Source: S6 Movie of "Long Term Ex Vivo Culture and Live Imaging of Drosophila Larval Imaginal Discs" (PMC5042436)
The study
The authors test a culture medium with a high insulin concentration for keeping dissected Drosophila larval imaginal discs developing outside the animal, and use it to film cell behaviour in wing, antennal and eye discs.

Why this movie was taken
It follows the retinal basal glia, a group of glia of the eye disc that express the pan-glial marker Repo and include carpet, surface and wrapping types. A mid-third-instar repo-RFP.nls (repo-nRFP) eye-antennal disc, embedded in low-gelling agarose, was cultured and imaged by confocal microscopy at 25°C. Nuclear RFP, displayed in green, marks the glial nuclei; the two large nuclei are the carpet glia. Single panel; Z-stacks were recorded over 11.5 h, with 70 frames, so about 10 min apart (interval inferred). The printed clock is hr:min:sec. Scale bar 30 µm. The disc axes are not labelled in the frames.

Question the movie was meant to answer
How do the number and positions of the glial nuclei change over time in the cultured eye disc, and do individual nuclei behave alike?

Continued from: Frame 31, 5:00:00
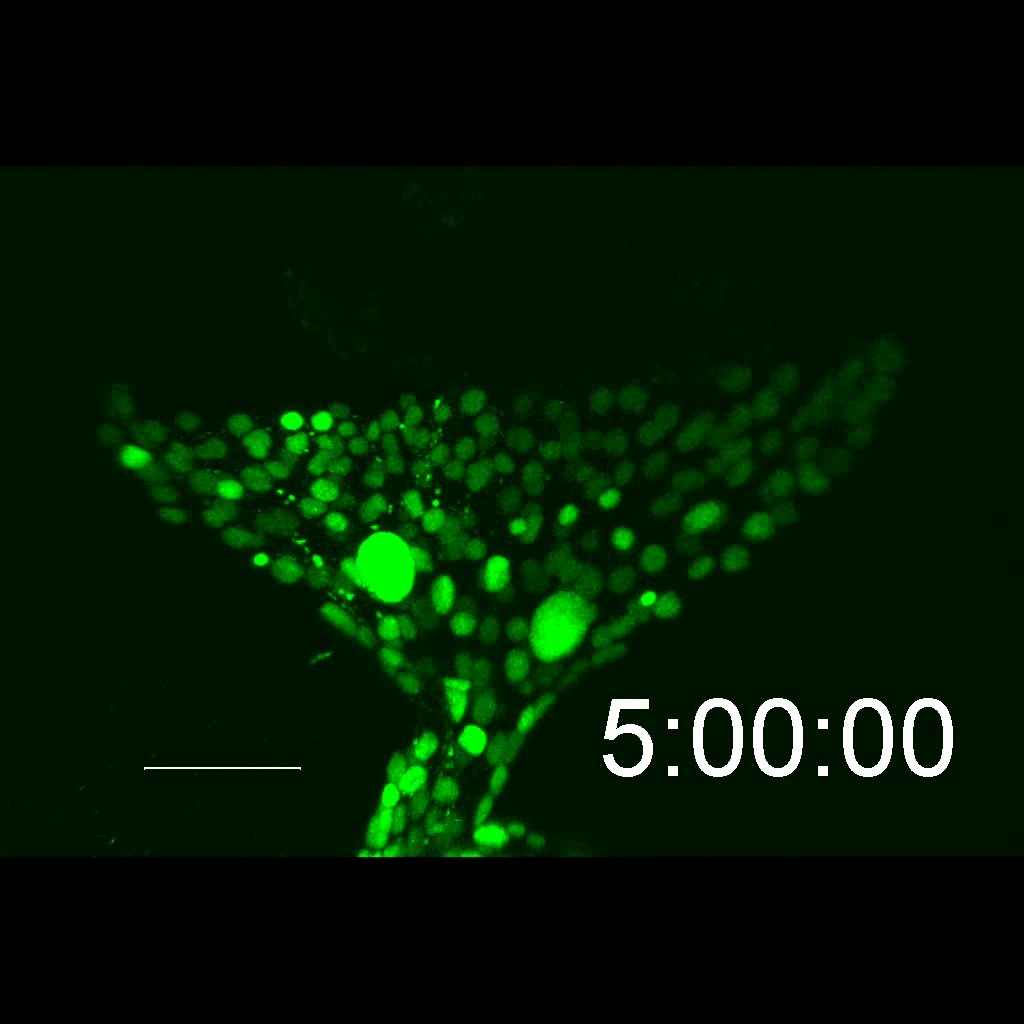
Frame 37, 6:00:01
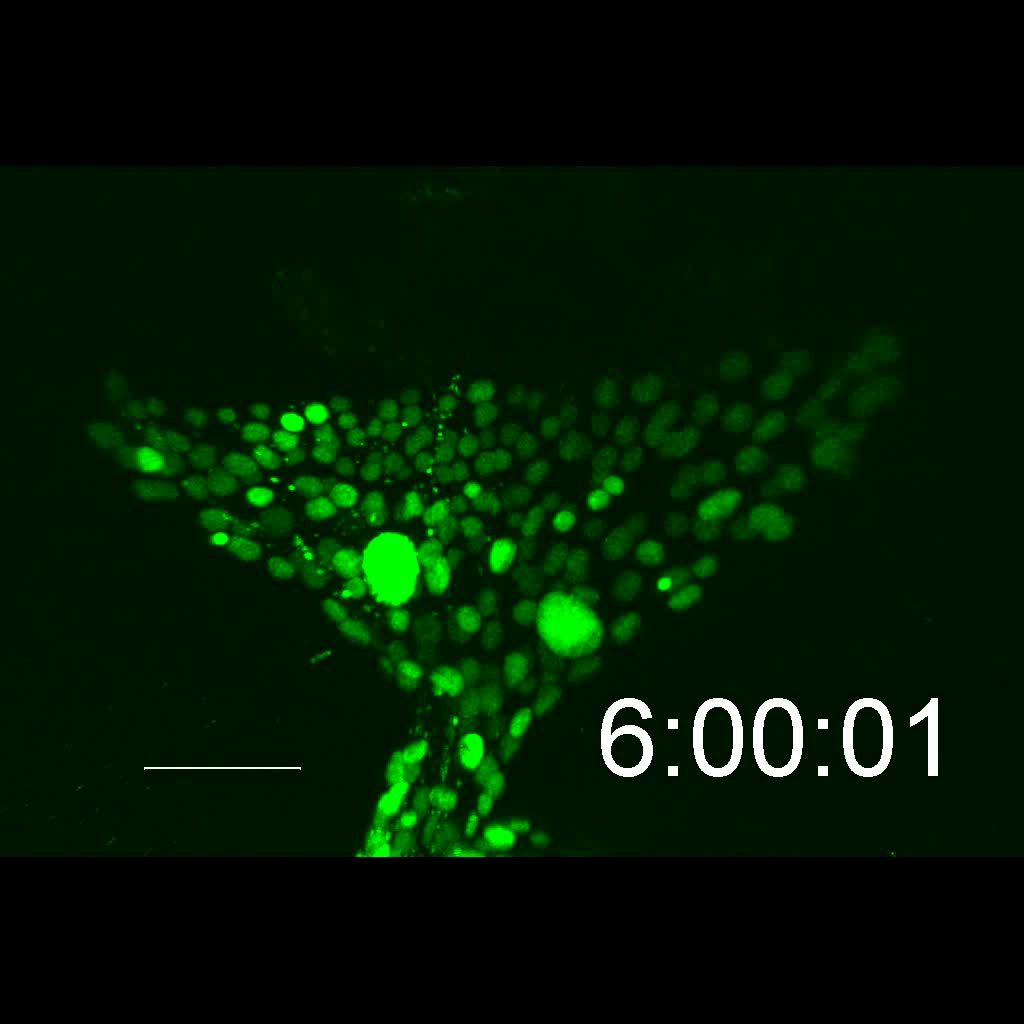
Divisions resume, one at the front and one in the optic stalk, so glia are added at both ends of the fan. At the front of the half farther from the clock, a nucleus gives way to a broad, faint RFP patch at 5:30, and by 5:50 two compact nuclei lie about 5–6 µm apart. In the stalk, an elongated nucleus dissolves at 5:40–5:50, and by 6:00 two small nuclei lie end to end, about 5 µm apart along the stalk.

Recently born cells continue on separate routes. In the half-fan nearer the clock, one compact nucleus, probably one of the daughters, runs about 9 µm inward and forward between 5:20 and 5:50, then pauses. Another advances about 9 µm over the hour to sit beside a third, while the fourth hardly moves. On the opposite half, a bright nucleus waits, then moves about 5 µm inward, again a pause followed by a run.

At the stalk's mouth, the overlapping bodies splay apart, then give way to one rounded profile by 6:00; they may be stacked nuclei or lobes of one deformed nucleus.

The carpet nucleus nearer the clock rounds up after 5:40; both shift only 1–2 µm. The suspected corpse moves about 4 µm outward by 5:30, then stops, still compact. The front gains 2 µm at most.

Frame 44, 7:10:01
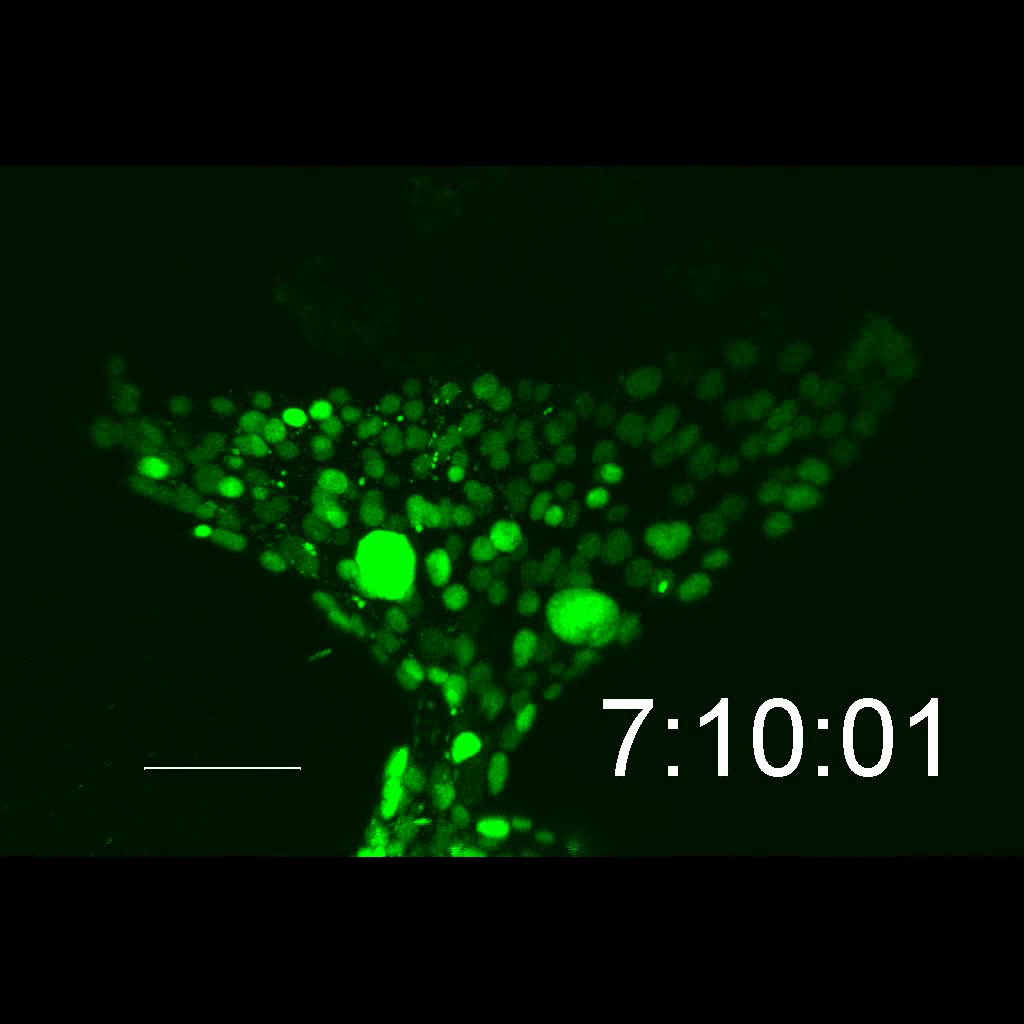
Another glial cell divides while its neighbours keep sorting themselves in short bursts. In the half farther from the clock, a nucleus spreads into a faint RFP patch at 6:50–7:00, and by 7:10 two small compact nuclei sit about 8 µm apart, well behind the front.

In the half-fan nearer the clock, a bright flank nucleus runs about 11 µm inward and toward the stalk, over half of it between 6:20 and 6:40, then stops against a round neighbour. The two overlap as a single two-lobed profile by 7:00, so the run ends at a contact rather than with a clear change in nuclear size. In the other half, a bright nucleus moves about 6–7 µm outward by 6:40 and settles. Between the carpet nuclei, a small nucleus advances about 5 µm by 6:20, then halts against a neighbour. The compact nuclei thought to be daughters shift only about 2 µm.

The carpet nucleus nearer the clock shifts about 3 µm outward, with a small nucleus pressed against its flank side; the other moves about 1 µm.

The bright stalk-mouth nucleus becomes lobed, oval, then teardrop-shaped without separating, which favours one deformable nucleus. The suspected corpse stays put but narrows to a sliver within a fainter round profile, consistent with degradation inside a neighbour, though overlap in depth could look similar. The front creeps forward by about 1 µm.

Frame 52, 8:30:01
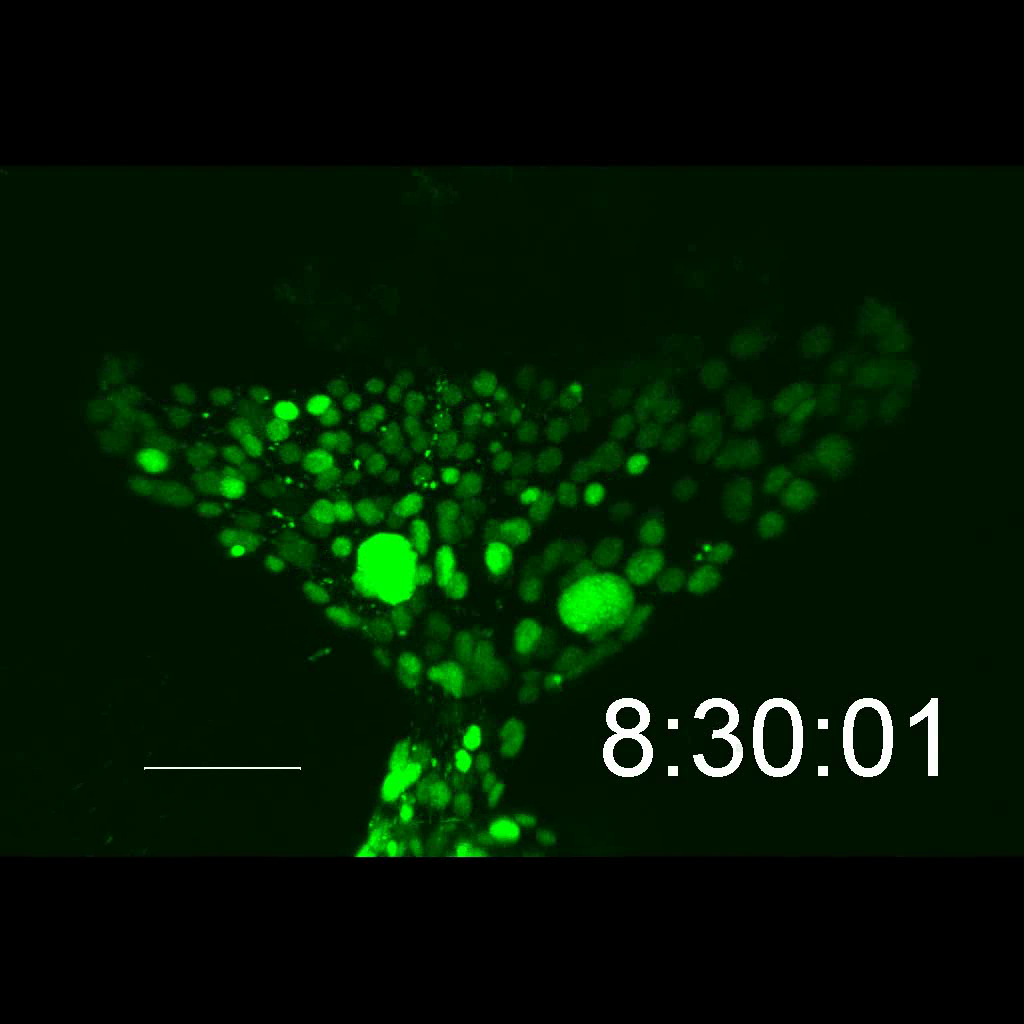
Glial division quickens: five cells divide within this interval, at the front, in the interior, on a flank and at the mouth of the optic stalk. At the front near the midline, a nucleus dissolves into a faint RFP patch at 7:20–7:30 and leaves two compact nuclei about 5 µm apart at 7:40. The teardrop-shaped nucleus at the stalk's mouth rounds up by 7:20, stays compact until 7:50, gives way to a broad patch by 8:00, and by 8:20 yields two small nuclei about 5 µm apart, swinging into line with the stalk by 8:30. This confirms that the lobed profile was one deformable nucleus. On the flank farther from the clock, another patch at 8:00–8:10 gives a pair about 11 µm apart. Just behind the front, two adjacent nuclei dissolve together at 8:10, and four compact nuclei replace them by 8:30.

The suspected corpse breaks into several specks by 8:00 and is carried about 10 µm outward and forward. That favours a dying glial cell being degraded, probably after engulfment, over a compact living nucleus.

The carpet nucleus nearer the clock shifts about 3.5 µm forward and outward; the other barely moves, and neither divides. Among the presumed earlier daughters, two move about 5 µm, away from the one between them. The front gains 1–2 µm.

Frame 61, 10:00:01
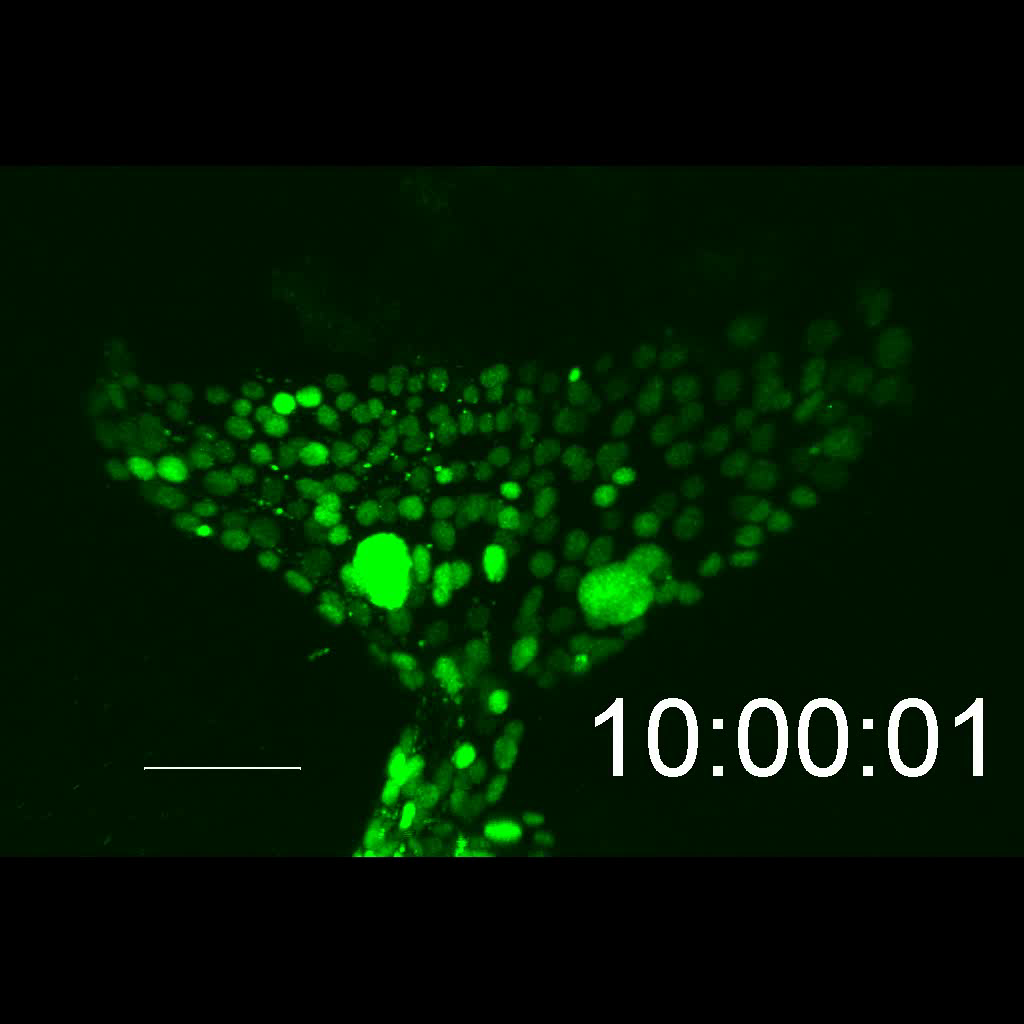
The run of glial divisions continues, with five more cells splitting by 9:30. Each passes through the same faint RFP patch for 10–20 min before two compact nuclei appear: one just behind the front in the half farther from the clock (pair at 8:40), one near the midline (9:00), one on the flank nearer the clock (9:10, about 8 µm apart), one at the front near the midline (9:20) and one farther out on that flank (9:30, about 7 µm apart). None follows in the last half hour, and neither carpet nucleus joins in.

The two glia born at the mouth of the optic stalk already behave differently. One nucleus travels about 13 µm into the eye disc by 9:30, then slips back about 5 µm; its sister stays in the stalk, growing rounder. The separation reaches 17–18 µm, too far for spindle relaxation alone, so one daughter probably migrates while the other stays anchored.

On the flank farther from the clock, a bright nucleus runs about 13 µm outward and settles beside another. Two presumed earlier daughters instead converge from about 10 to 5 µm, so glia do not simply disperse after division.

The corpse's fragments move outward and forward, and bright specks like them remain along the flank at 10:00, so clearance is incomplete. One carpet nucleus drifts about 4 µm outward, the other about 1 µm. The front gains about 1 µm.

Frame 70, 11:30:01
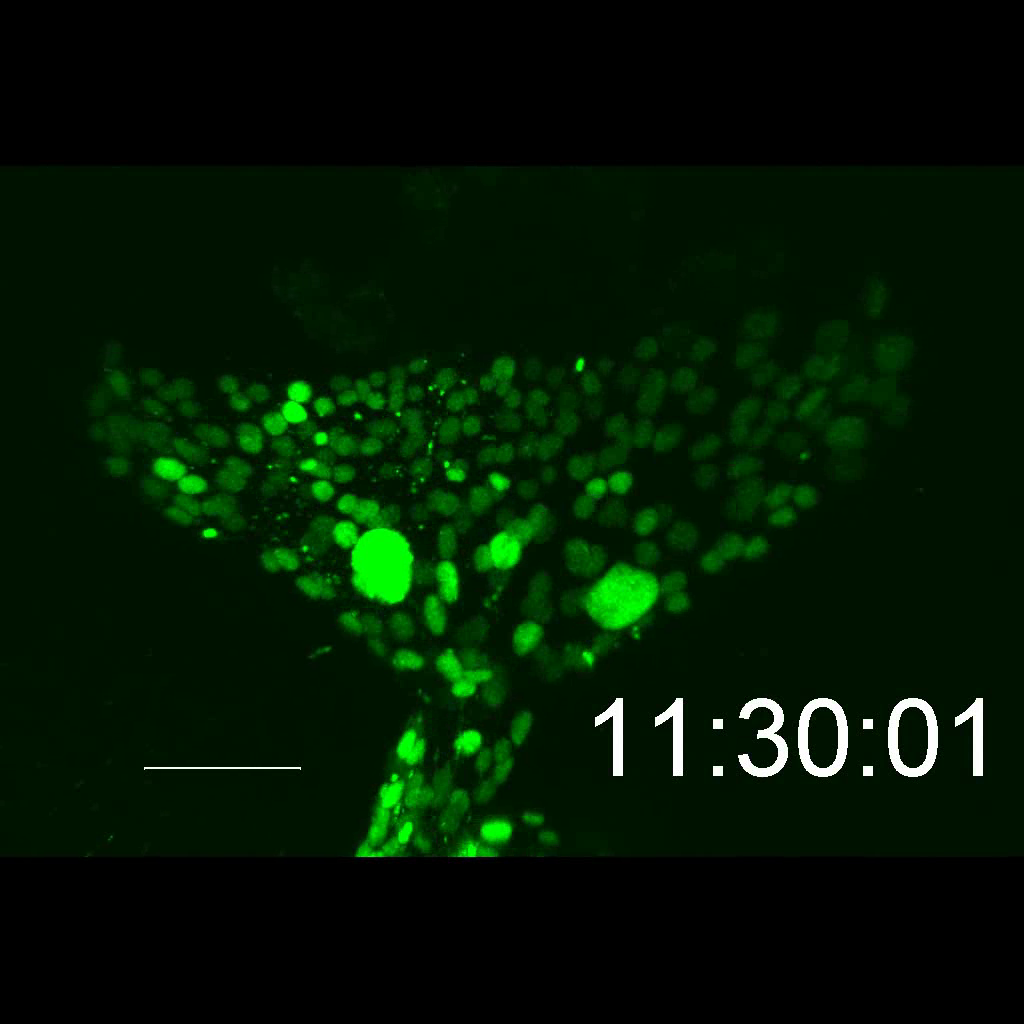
One more glial cell divides as the culture ends, and the rest keep rearranging locally. In the half farther from the clock, a bright nucleus behind the front spreads into a broad, faint RFP patch at 11:10–11:20, and by 11:30 two compact nuclei sit about 6 µm apart.

The stalk-born daughter that led into the disc moves about 7 µm sideways by 10:30 and joins a crowd at the stalk's mouth, while its sister edges about 2–3 µm discward. They end about 10 µm apart, so whether this division supplies the fan remains unproven. In the same crowd, a faint RFP patch appears by 10:40 and fades after 11:00 as a thin nucleus becomes visible; mitosis is possible, but no daughter pair is clear.

Elsewhere, neighbours swivel around each other: the compact pair in the half-fan nearer the clock turns through a large angle at a spacing of about 4–5 µm, suggesting adhesion or confinement. A central nucleus advances 3–4 µm, then stops and rounds.

The carpet nuclei shift only 1–2 µm and never visibly divide during the movie, while small glia divide and travel in bursts, so nuclear behaviour is clearly unequal. The front gains under 1 µm here, but its small steps add up to about 12–13 µm since 0:00.

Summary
The retinal basal glia form a fan that fills from the optic stalk. At 0:00 well over a hundred small nuclei and two large carpet nuclei are present. The small glia add cells from within: about 19 divisions are visible, each with a nucleus dissolving into a faint RFP patch for 10–20 min, then two compact daughters as RFP.nls is re-imported. They occur on both flanks, in the interior, at the front and in the stalk, and eleven fall between 6:50 and 9:30. Glia travel in bursts between pauses, inward, outward and stalkward. One presumed dying cell condenses from about 2:10 and fragments by 8:00.

The front advances slowly, about 12–13 µm by 11:30 after allowing for drift, and faster in the first half. Both carpet nuclei also ride forward by 5–6 µm, so lengthening or flattening of the tissue probably contributes alongside glial migration behind the furrow. The fan widens by about a tenth, and the carpet nuclei move apart from about 31 to 46 µm.

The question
The movie answers it largely. On position and individuality it is clear: small nuclei wait, run, reverse or stay put (3:00, 4:00, 5:50, 9:30), even sisters differ (9:30), and carpet nuclei shift slowly without visibly dividing. On number, divisions at 1:10–1:20, 2:40–3:20, 5:50–6:00, 7:10–9:30 and 11:30 demonstrate additions, against one probable loss. The nuclei that can be resolved in the fan rise by roughly a third to nearly a half. Visible divisions cannot explain all of that: entry from the stalk and less overlap in a fan whose area grows by about half must contribute, so the true net change needs three-dimensional tracking.

Nuclear RFP alone cannot separate surface from wrapping glia, but only surface glia are known to divide [PMC7595039]. The study's C527 movie appears to show this same disc, and several dividing cells, including those at 1:10, 5:50, 7:40 and 9:30, carry that surface-glia marker. Some dividing nuclei near the midline show little of it.

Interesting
Divisions cluster: none is clear between 3:20 and 5:30, eleven follow between 6:50 and 9:30, then none until 11:10. A shared signal, partly synchronous cell cycles or chance could explain this; confidence in the cluster is fair, in any cause low. A Fucci reporter with insulin or FGF receptor inhibition would test it.

The suspected corpse travels for hours before fragmenting (2:10–8:00), at times within a fainter round profile, and bright specks remain on that flank to the end. Neighbouring glia may engulf and carry dead cells. I am moderately confident of death, less of engulfment. A caspase sensor, a membrane marker and loss of the engulfment receptor Draper would test this.

The stalk-born sisters separate to 17–18 µm by 9:30, then end about 10 µm apart; another pair swivels at 4–5 µm. Sister glia may differ in fate or merely in local contacts. The motions are clear, their cause is not. Clonal labelling with membrane and subtype markers would distinguish these.

The carpet nucleus nearer the clock dims slightly without clear enlargement. The other looks larger, mostly by 2:30, but it is saturated and neighbours press against it, so endoreplication during culture is not shown; DNA measurement and EdU would test it.

